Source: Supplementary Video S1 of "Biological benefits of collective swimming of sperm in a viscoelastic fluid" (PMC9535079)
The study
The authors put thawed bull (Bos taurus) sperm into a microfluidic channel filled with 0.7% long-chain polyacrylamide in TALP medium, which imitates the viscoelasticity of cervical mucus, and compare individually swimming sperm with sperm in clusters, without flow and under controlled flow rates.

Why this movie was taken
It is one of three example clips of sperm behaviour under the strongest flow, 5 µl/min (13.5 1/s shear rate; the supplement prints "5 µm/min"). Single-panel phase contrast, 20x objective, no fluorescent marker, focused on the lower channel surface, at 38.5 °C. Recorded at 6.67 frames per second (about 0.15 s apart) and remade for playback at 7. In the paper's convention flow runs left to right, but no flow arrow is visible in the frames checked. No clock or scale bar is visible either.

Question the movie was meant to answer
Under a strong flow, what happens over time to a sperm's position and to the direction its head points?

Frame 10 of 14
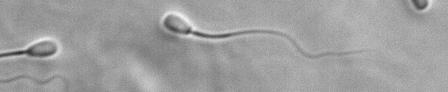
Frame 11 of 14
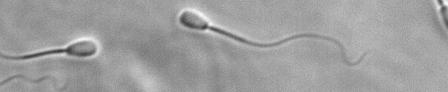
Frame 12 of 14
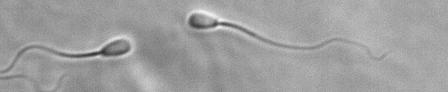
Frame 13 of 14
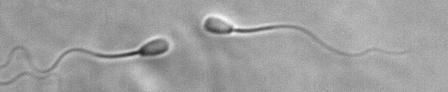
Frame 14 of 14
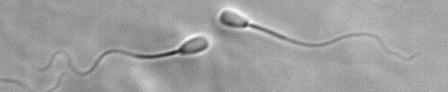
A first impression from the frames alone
The two opposite-facing sperm carry different waveforms: stretched when the tail trails downstream, compact with tight distal bends when it trails upstream. Seen: in frame 14 the downstream-facing cell spans only about 5.4 head lengths from head centre to visible tip, and neighbouring bends lie roughly one head length apart with large, tight distal curves. The upstream-facing cell spans about 6 to 6.7 head lengths through the movie, with bends roughly 1.6 to 2 head lengths apart and shallow distal bends. Known: near a wall, shear acts differently on the distal tail and on the head if the tail sits higher. Inference: faster fluid would pull the tail of an upstream-facing cell away from its head and straighten the wave, but push the tail of a downstream-facing cell toward its head and bunch the wave up. Flow could then alter thrust depending on heading, so simply adding or subtracting one common swimming speed, as the notes do, may be wrong. Only two cells are compared, and ordinary cell-to-cell variation or a different motility state is a strong alternative.

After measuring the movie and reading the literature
Sperm tail-wave difference is not set by heading
Two bull sperm facing opposite ways in a flow do have very different tail waves, but three other sperm facing upstream or near it, at the same stated flow rate, carry a compact wave like the downstream-facing ones, so the difference is better put down to one unusual cell than to the direction it faces.

What could not be tested comes first. There is no zero-flow movie, no cell filmed both straight upstream and straight downstream, no beat frequency, and no measured flow at each cell (attempt failed). The verdict rests on seven traced cells.

The first reader noticed that two bull sperm facing opposite ways in Video S1 have different tail waves, and proposed that flow stretches a tail trailing downstream and bunches one trailing upstream.

The contrast is real. The upstream-facing cell keeps an unusually straight tail: end-to-end distance over path length is 0.946 (0.91-0.96 in 14 frames), and the tail turns through 116 degrees in total. The downstream-facing cell, whole in one frame only, gives 0.825 and 358 degrees. Its visible contour is short, so some tip is probably hidden and the span comparison a little inflated.

The proposed cause does not fit the other movies. Of four cells facing upstream or near it, one is stretched and three, all in Video S3, are compact. C3, within 15 degrees of straight upstream, gives 0.864 and 265 degrees; the downstream-facing cell of Video S2 gives 0.852 and 286 degrees, with distal curvature 0.064 and 0.059 per px. Opposite headings, nearly the same wave. The stretched cell is also straighter near its head, so it looks like a cell with a different beat rather than one with its distal tail pulled. That is inference; why it beats so is untested.

Some results go the other way. As C1 swings from near upstream to across the flow its tail folds more (0.833 to 0.756), and distal curvature rises slightly (0.059 to 0.063). Time, turning and heading change together and C1 never faces straight downstream, so a small heading effect cannot be excluded. The three compact upstream cells share one movie, so different local shear is also possible, although downstream-moving cells travel at similar speeds in all three movies (about 32-37 px/frame, one cell each).

One lead: the stretched cell goes backward, while 3 of 3 compact cells make headway when near upstream. But one of these later stalls and another is swept away, so beat shape as the cause of push-back is only a hypothesis.

Figure 5A-B of the paper shows these cells, but in what I read wave shape by heading is neither measured nor mentioned. The nearest work, in human sperm, found no change of beat amplitude or asymmetry across head angles or against no flow (PMC4804285); bovine waveforms vary across a population (PMC7353979). The finding is best read as ordinary variation between cells. The caution about one common swimming speed stands, because cells differ.

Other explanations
1. Heading-dependent stretching and bunching by shear, as the main cause. For: the main pair has the predicted sign; both downstream-facing cells (2 of 2) are compact, as is C2, swept across and downstream. Against: 3 of 4 cells facing upstream or near it are compact; only C3 of those is straight upstream throughout; the outlier is straighter near the head too. About 7%.
2. A small modulation by heading on top of large cell differences. For: in 1 of 1 turning cell followed (C1), chord/arc falls 0.833, 0.798, 0.756 and turning rises 269, 304, 335 deg from under 45 to 45-75 to 75-110 deg (chord/arc against angle, Spearman -0.76, 40 serially dependent frames). Distal RMS curvature also rises slightly (0.059, 0.062, 0.063; Spearman 0.32, p = 0.045). Against: heading, time and active turning change together; C1 never faces straight downstream; C3 (0.864, upstream) is level with B (0.852, downstream). Cannot be excluded: about 25%. It can hold together with the cell-difference explanation.
3. Different local shear or height in the main movie from Video3. Untested. The lower-left tail in the main movie argues weakly against it, but its heading is inferred. About 10%.
4. Hidden or out-of-focus distal tail. Explains part of the short span of the downstream cell, not chord/arc or curvature; the upstream cell's contour (204-222 px) overlaps the others. As full cause: under 5%.
5. Aliased beat phase. The upstream cell's most bent of 14 frames (0.91) is straighter than the straightest of 21 Video2 frames (0.89). But the main-movie downstream cell has 1 frame only, so its own range is unknown. Under 5%.

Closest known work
Nearest: PMC4804285 (opened): in human sperm turning into flow, beat amplitude and asymmetry do not differ among head angles 90, 60, 30 and 0 deg and a no-flow control (15-26 sperm per angle, p = 0.66 and 0.82). Same question, negative answer. It did not test downstream-facing cells, wavelength or curvature, bull sperm, or a viscoelastic fluid. What is left as new here is only a small counterexample (3 of 4 cells) in bull sperm.
PMC7353979 (opened): post-thaw bovine waveforms on the scale of hundreds of cells as population distributions; supports variation between cells. The passages I read do not concern flow heading.
PMC11092832 (opened): near a surface in highly viscoelastic fluid, three bends of differing amplitude propagate down the tail, up to about 10 um; consistent with the compact waves; no comparison by heading in the passages read.
PMC8387022 (opened): bovine sperm beat asymmetry varies continuously between cells; no waveform comparison by heading in the passages read.
PMC4031982 (opened): bull beat becomes essentially two-dimensional at high viscosity; no such comparison in the passages read.

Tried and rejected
A first tracer (threshold plus geodesic farthest point) ran past the tail tip into noise and occluding blobs and was discarded. A slow direction-following tracer returned nothing; its vectorised version worked. Frames where the trace was captured by debris or self-overlap, or judged doubtful, were dropped (C1: 9, 27, 39, 41; C2: 28, 31; C3: 36, 37, 39; C4: 38, 41, 42), and the downstream cell's trace was cut at its visible tip. An automatic head-length profile (end of) was too noisy to use. Cross-correlation for flow in Video3 failed on a software argument, and when rerun gave inconsistent vectors. Beat frequency was not attempted.

